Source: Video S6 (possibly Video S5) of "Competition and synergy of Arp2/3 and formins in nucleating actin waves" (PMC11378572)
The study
The authors use TIRF microscopy to film the ventral cortex of living RBL-2H3 cells (rat basophilic leukemia, a mast cell model) and ask how actin nucleators and their upstream regulator, the GTPase Cdc42, behave relative to one another.

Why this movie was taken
It compares an untreated cell (top row) with a cell given 2 µM cytochalasin D (bottom row), a drug that blocks the barbed ends of actin filaments; in the main experiments it was applied for 18-24 h. Columns, left to right: Cdc42 BD-GFP, a biosensor for active endogenous Cdc42 (inverted grey, darker is more signal); LifeAct-mRuby, an F-actin reporter (inverted grey); merge (Cdc42 green, LifeAct magenta); and a kymograph, apparently taken along the dashed line in the merge. Blue triangles on the kymograph probably mark the current time. Clock at top left of the image panels; playback 24× real time. Scale bars 10 µm. The clip may loop.

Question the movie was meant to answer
How do active Cdc42 and F-actin signals at the cortex change over time, with and without cytochalasin D?

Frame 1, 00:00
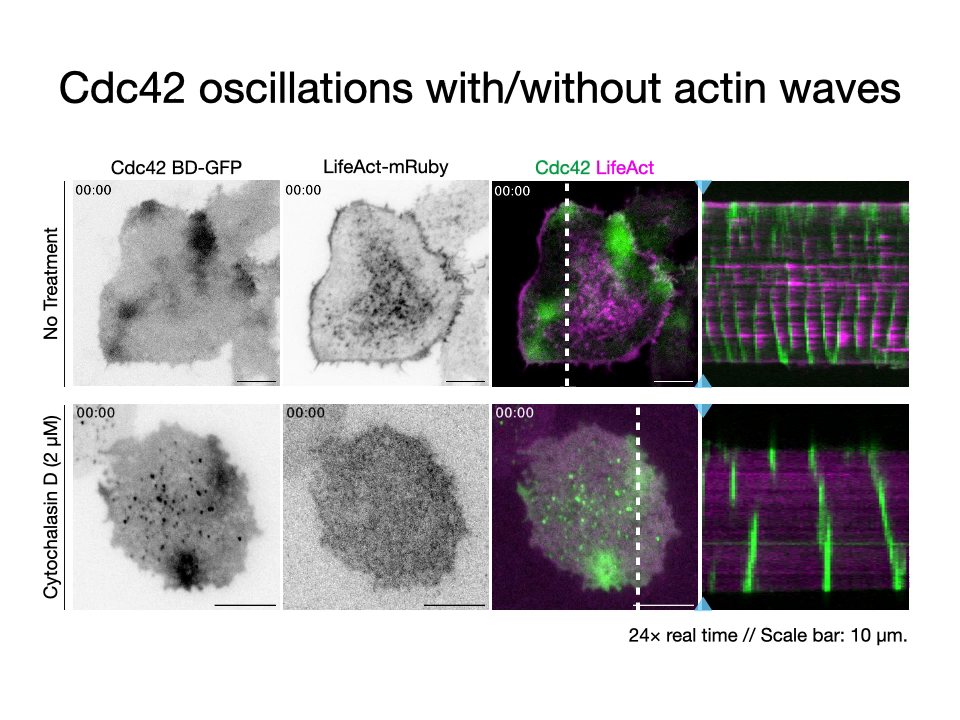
Cdc42 is a membrane-anchored GTPase switch: GEFs load it with GTP and GAPs turn it off. In its active form it recruits N-WASP-family proteins, which drive Arp2/3 to nucleate branched actin, and it can also engage some formins. In mast cells these modules can fire as repeated cortical waves. The experiment asks whether Cdc42 cycling needs actin, for instance as delayed negative feedback, or can run upstream without it. Cytochalasin D caps barbed ends, so filaments cannot elongate normally.

In the untreated cell, active Cdc42 is already concentrated in several broad patches near the periphery. F-actin forms a cortical rim with short spikes and many ventral puncta, densest centrally. The strongest Cdc42 patches do not coincide with the densest actin, which would fit a time lag, though one frame cannot show order.

The treated cell remains spread but has lost organised actin: LifeAct is weak and nearly even, without rim or puncta. Yet Cdc42 is still active in a strong patch at one edge and a fainter one along the flank, so local activation survives. Its small, sharp biosensor spots are probably vesicles or sensor aggregates. The kymographs already preview recurring Cdc42 bands in both cells, sparser under drug and without matching LifeAct bands.

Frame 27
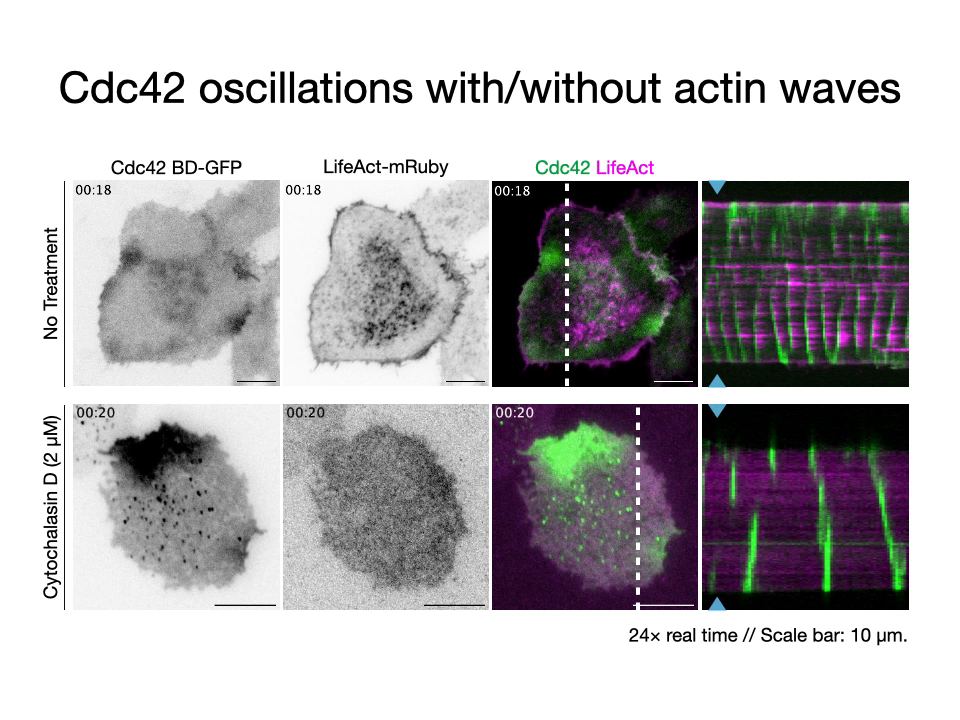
Cdc42 is switching on and off within seconds in both cells, so its cycling does not need organised actin waves. In the untreated cell, the peripheral patches spread inward as curved bands with clearing behind them. By 00:15 the upper region has gone quiet, and by 00:18 activity remains mainly at the edges and faintly in the centre. The actin puncta redistribute too: around 00:09-00:12 they brighten in areas that active Cdc42 is leaving, notably the right flank. This fits Cdc42 leading actin assembly.

In the treated cell, active Cdc42 moves along the margin as well as pulsing. The initial bottom-edge patch dims to a trace by 00:04-00:08, then activity strengthens at the lower-right edge by 00:12-00:16 and climbs toward the right margin by 00:20. On the other side, a weak left-edge patch at 00:04-00:08 shifts to the upper left by 00:16 and erupts there by 00:20. Both advance at roughly 0.4-0.5 µm/s, in opposite senses. LifeAct shows no matching rise, so the membrane simply moving closer is an unlikely cause. Rapid ignition suggests positive feedback through GEFs, and shut-off probably comes from GAPs or another delayed inhibitor, though undetected short filaments could contribute. The sharp biosensor spots persist throughout, unlike the patches, supporting their separate origin.

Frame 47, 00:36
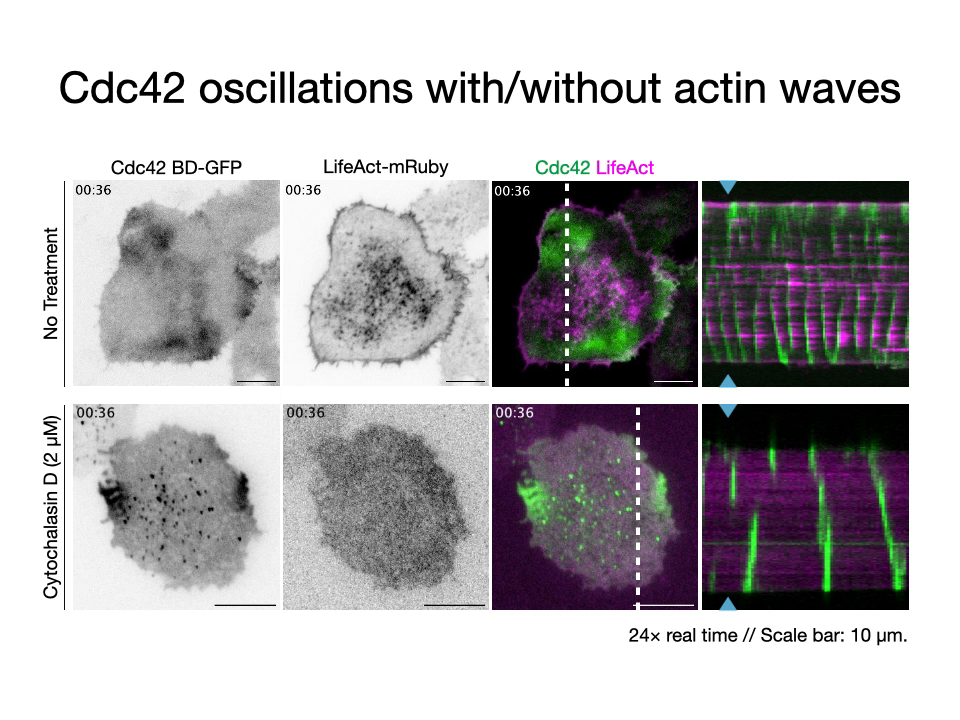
Cdc42 keeps firing in successive pulses in both cells, but only in the untreated cell does actin visibly answer. There, active Cdc42 peaks on the left flank at 00:24-00:27 and fades around 00:30, while actin puncta fill in that flank from 00:27, peak at 00:30 and remain at 00:33. This lag of 5-6 s between peaks strengthens the case that Cdc42 leads, probably by recruiting actin nucleators. Activity on the right flank shifts toward the lower margin, and the upper lobe, quiet at 00:18, re-ignites by 00:36, so its cortex has recovered excitability.

In the treated cell, the large upper pulse contracts into a compact, inward domain at 00:24, then largely collapses by 00:28. The patch on the right margin keeps climbing: it reaches the right tip by 00:24, dims at 00:28, and is strong again farther up by 00:32-00:36, at about 0.5 µm/s, when the left edge also ignites. LifeAct stays flat throughout. Travel, spread and rapid shut-off therefore occur without a detectable actin wave, favouring inhibition within the GTPase circuit, perhaps GAP recruitment or GEF loss. The left patch's stripes may be membrane folds.

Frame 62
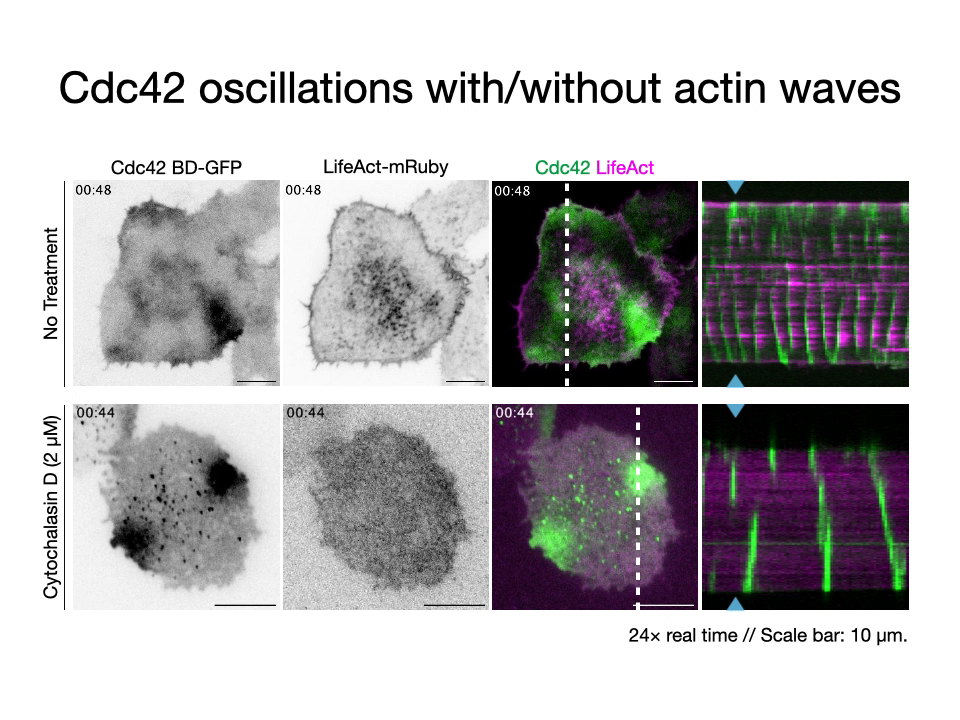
Active Cdc42 now travels on both sides of the treated cell, probably because each active zone ignites resting membrane ahead while inhibition closes it down behind. The left-edge patch moves down the margin and inward between 00:36 and 00:44, while the right-edge patch, climbing since the start of its run at the lower right, moves farther up and inward, so both circulate in the same sense. They cover several micrometres in 8 s and grow, with LifeAct still flat. A reaction-diffusion wave of GEF-driven activation would explain this without actin pushing, though on the left, where the run is short so far, two staggered local ignitions could look similar.

In the untreated cell, upper-lobe activity shifts to the outer margin by 00:42, while scattered actin puncta appear in the lobe behind it. The lower patch peaks at 00:39 and breaks up by 00:42, as puncta increase in the lower right. Cdc42 then re-fires at the lower-right corner by 00:45 and intensifies by 00:48. Left-flank puncta meanwhile fade, probably because filaments there turn over once their Cdc42 input has ended.

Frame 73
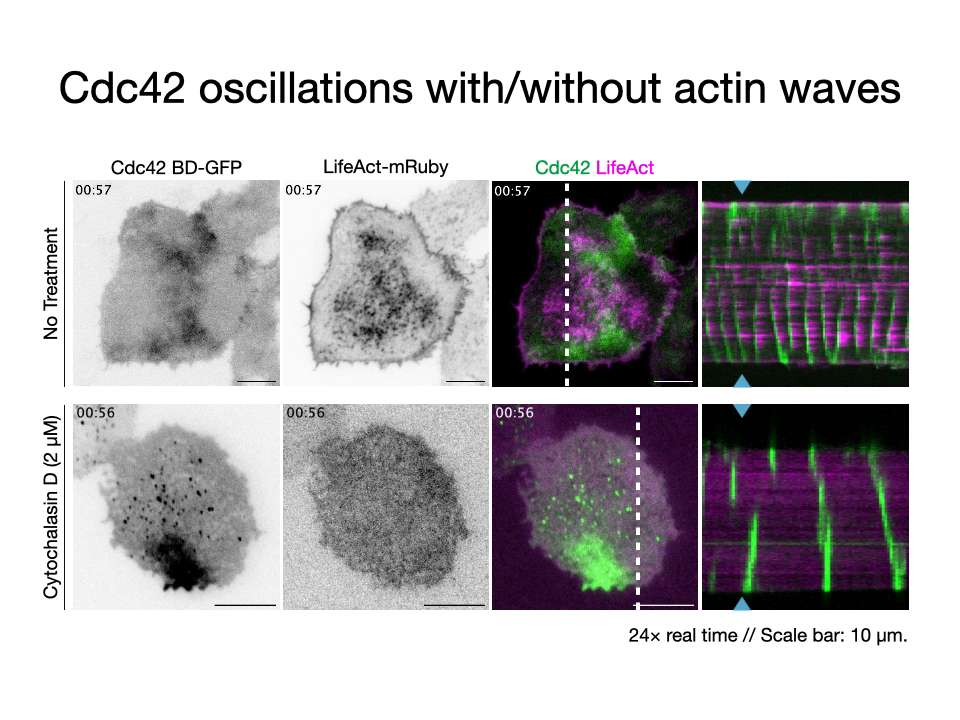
Active Cdc42 in the treated cell now runs as one continuous travelling wave, which makes staggered local ignition a weaker explanation for the left-edge patch. Between 00:44 and 00:56 it sweeps down the margin to the bottom edge, roughly 9 µm (under 1 µm/s), with membrane behind it returning to baseline and LifeAct still flat. The right-edge patch instead collapses by 00:48 at the upper right, near cortex that was weakly active at 00:32-00:36, so it may have met refractory membrane or run short of GEF. Neighbouring domains can thus propagate or extinguish independently.

In the untreated cell, actin repeatedly follows Cdc42, appearing within about 3 s and peaking about 5 s after it. As the lower-right Cdc42 patch fades at 00:51, puncta strengthen on the right. Cdc42 activity on the left at 00:51 is followed by puncta there at 00:54. Cdc42 then occupies compact domains in the upper lobe and lower centre at 00:54. By 00:57 both have shifted rightward, leaving fresh puncta where they had been. This is the delay expected if Cdc42 must first recruit nucleators. In the same cell type, Arp3 follows N-WASP by about 3 s and F-actin follows Arp3 by about 2 s, yet a formin inhibitor abolished the actin waves while an Arp2/3 inhibitor did not (PMC10985548), so formins probably contribute much of this actin.

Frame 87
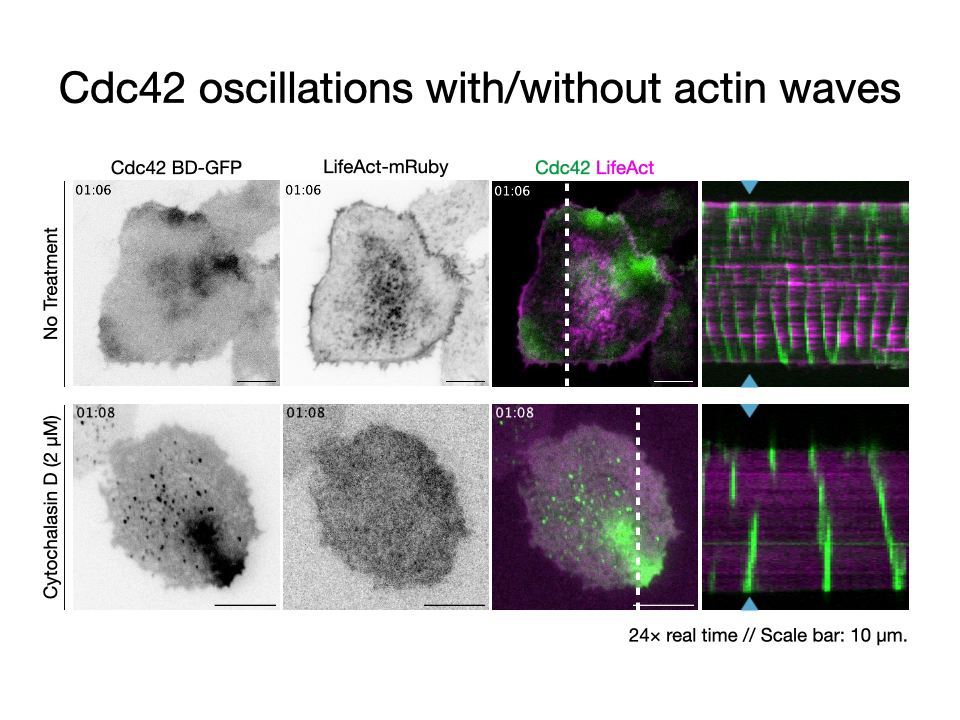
In the treated cell, active Cdc42 continues around the margin in the same sense, but its strength is not constant. The bottom-edge patch weakens sharply by 01:00, leaving a dim domain slightly inward and a small focus farther along the edge. By 01:08 both have flared at the lower right, about 6 µm onward, while LifeAct stays flat. The domain kept advancing by about 2 µm every 4 s through the dip, so the wave probably nearly failed, then recovered as GEF-driven positive feedback took hold in rested membrane. Fresh ignition beside a dying patch is possible but would not so readily keep the same pace.

In the untreated cell, Cdc42 contracts into compact central foci at 01:00. Activity in the lower centre fades by 01:03, when actin puncta gather into a dense column there, again lagging by seconds. Cdc42 meanwhile fires at the lower-left corner, then strongly at the upper right flank and lobe tip by 01:06. The left flank has lost most of its puncta, so its cortex may have reset, though the treated cell shows that recovery need not depend on actin waves.

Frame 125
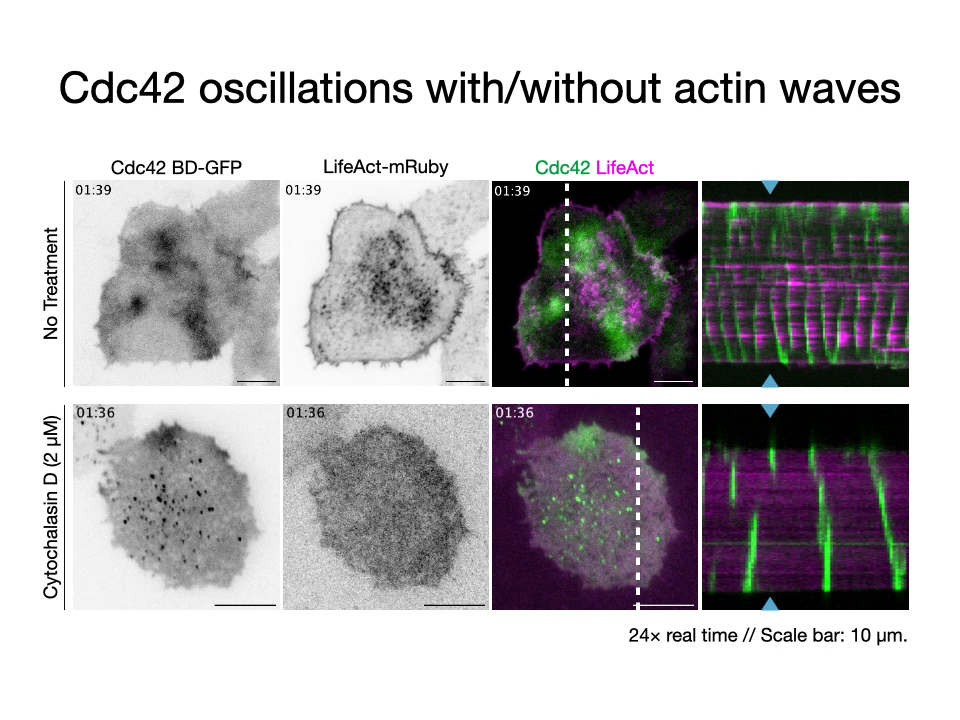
Active Cdc42 in the treated cell nearly dies out after a strong run, then recovers at the upper right and ignites at a second site, so pulses can fade and restart without a detectable actin wave. The two lower-right domains merge by 01:12, and the patch climbs to the right margin at its strongest by 01:16. It weakens sharply by 01:20, and at 01:24 the cell is almost at baseline. A faint edge focus about 7 µm farther up the right margin at 01:28 moves on to the upper right by 01:36, in the same sense and at a similar pace, so a weakened wave may have survived. Separately, the upper edge ignites by 01:32 and spreads inward by 01:36, well ahead of that focus, as local ignition of rested membrane would. LifeAct stays flat even under the strongest patch, so shut-off probably comes from GAPs or GEF loss.

In the untreated cell, Cdc42 in the upper lobe and lower centre at 01:12 gives way to puncta there by 01:18, and lower-left activity at 01:18 to puncta by 01:21. Cdc42 meanwhile retreats to the flanks by 01:27, leaving an actin-filled interior. As those puncta thin by 01:33, activity re-enters from the right, and the lobe refires by 01:39, about 27 s after its last pulse.

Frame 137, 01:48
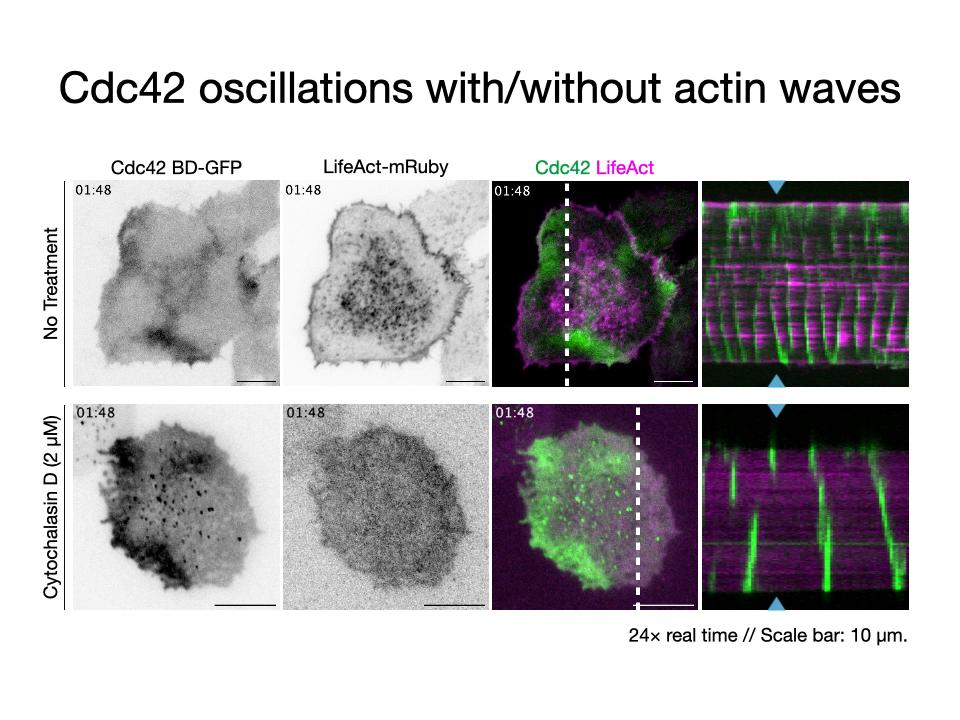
In the treated cell, a large part of the cortex now activates Cdc42 almost together, probably because several rested sites cross threshold at nearly the same time. The faint right-margin focus surges at the upper right by 01:40, overtaking the upper-edge pulse; this patch widens inward by 01:44 and is only a faint inward remnant by 01:48. The upper-left corner fires at 01:44, and by 01:48 activity fills most of the left margin down to the bottom edge. That stretch is over 20 µm long, too far for the earlier sub-1 µm/s wave to cross in 4 s, and weaker activity already dotted it at 01:40-01:44. More than half of the ventral cortex is active by 01:48, while the lower right margin, active at 01:16, stays quiet, perhaps still refractory. LifeAct remains flat.

In the untreated cell, the compact left-interior Cdc42 focus disperses by 01:42, when actin puncta cluster at that same site; they peak at 01:45, a local example of the 5 s lag. Lobe activity splits toward its margins, while the lower-right patch moves toward the lower centre by 01:48, leaving a puncta-filled interior.

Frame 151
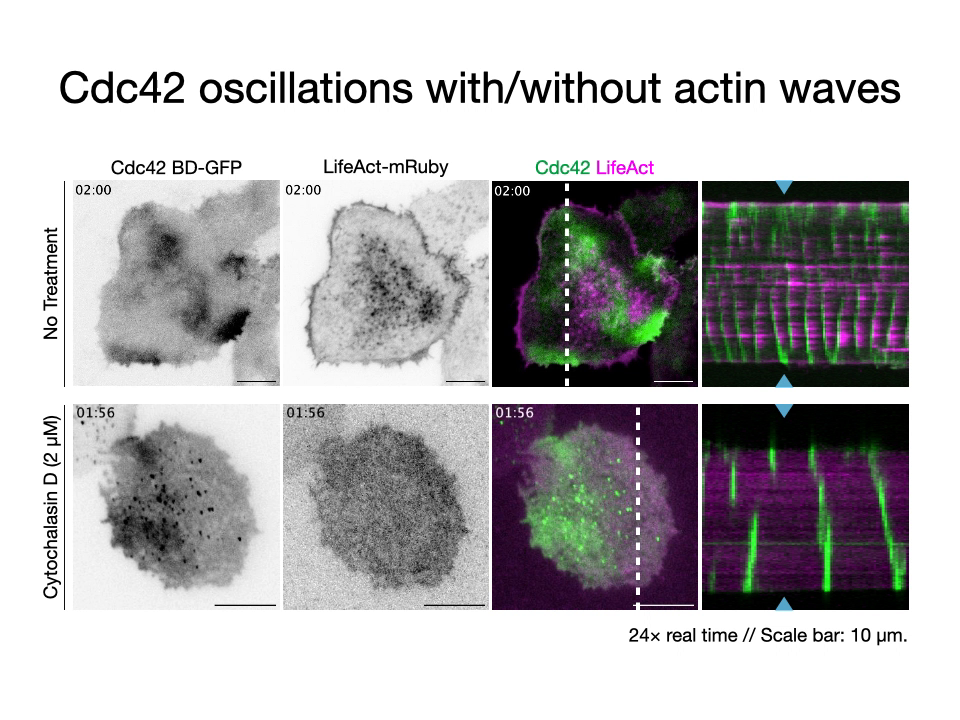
The treated cell's broad Cdc42 activation resolves into two separate domains and then switches down, supporting several ignition sites rather than one wave. By 01:52 the middle of the left margin has quieted, while strong domains lie just inside the upper-left and lower-left edges. By 01:56 the upper one is faint and the lower one weaker and spread inward, with LifeAct still flat. Such widespread decay within 4 s again favours GAP recruitment, GEF loss or local depletion of activators, though these frames cannot separate them. The right margin stays quiet.

In the untreated cell, right-flank Cdc42 moves inward by 01:54, intensifies by 01:57 and reaches the lower-right edge by 02:00, travelling at roughly 1 µm/s. Actin puncta are densely clustered in its wake by 02:00, peaking 4-5 s after Cdc42 as elsewhere. The lower-centre domain meanwhile retreats to the bottom edge, and the lobe refires, about 20 s after its 01:39 pulse. Left-interior puncta thin out, probably because nucleation there has ended.

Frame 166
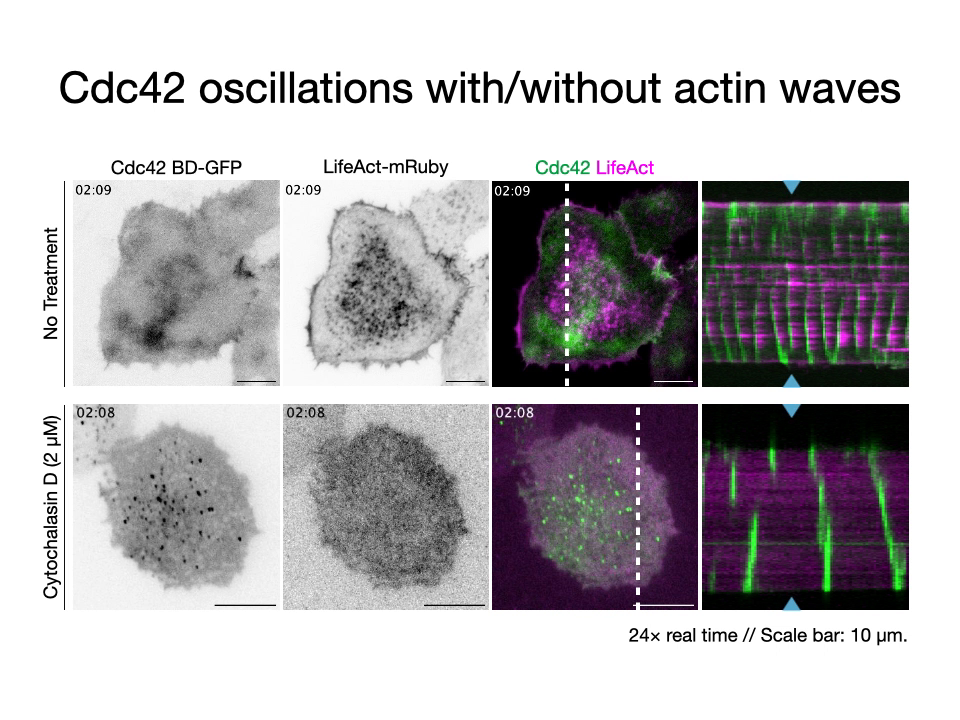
Active Cdc42 in the treated cell now falls to baseline across almost the whole ventral cortex, so the circuit can rest as well as cycle. The lower-left domain condenses into an inward patch at 02:00 and is faint by 02:04, when a small focus remains at the lower-left edge. By 02:08 little but the sharp, stable biosensor spots is left. The broad firing probably left widespread GAP activity or depleted GEF behind it. The right margin has stayed silent for about 45 s, similar to the gap between its first two pulses (about 00:28 to 01:16), so its silence does not tell us whether it is refractory or simply lacks a trigger. LifeAct remains flat.

In the untreated cell, Cdc42 in the lobe fades after 02:00 and actin puncta thicken there by 02:06. A left-interior Cdc42 focus at 02:03 likewise gives way to clustered puncta at that site by 02:06-02:09, repeating the lag. The lower-right edge patch dies away, while activity gathers in a compact lower-left focus by 02:09.

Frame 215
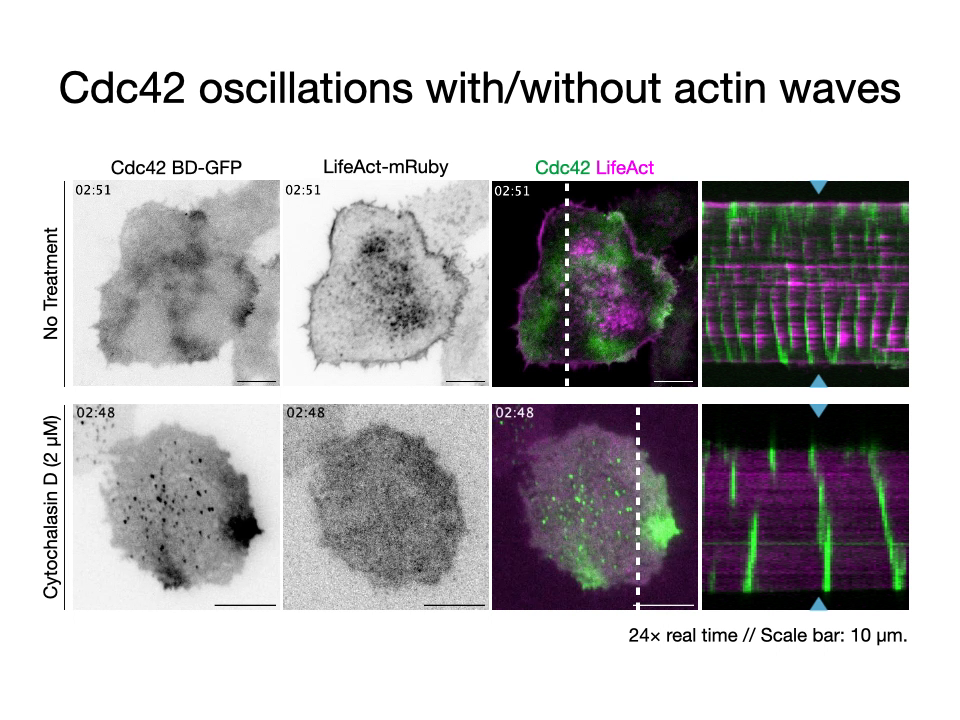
Active Cdc42 in the treated cell emerges from rest on both sides, so the circuit can restart without a detectable actin wave. By 02:20-02:24 the left edge glows faintly and a tiny focus sits on the right margin. The left activity creeps down its margin at about 0.5 µm/s, a lower-left edge spot by 02:32-02:36, and becomes the bottom-edge patch by 02:48. The right focus stays weak for some 20 s. A separate focus above it, at the upper right, ignites by 02:36; activity then lines the margin by 02:44 and condenses strongly at the right tip by 02:48. The slow start and fast surge fit GEF-driven positive feedback crossing a threshold. The right-hand activity shifts down the edge, opposite to the earlier circulation and to the left-hand wave, so direction is set locally, although the pre-existing weak focus means staggered ignition could contribute. LifeAct stays flat.

In the untreated cell, actin still follows Cdc42. Lobe activity at 02:24 gives way to clustered puncta by 02:30, left-interior activity at 02:30 to puncta by 02:36, and the strong lower-right domain at 02:42 to dense puncta that peak at 02:48.

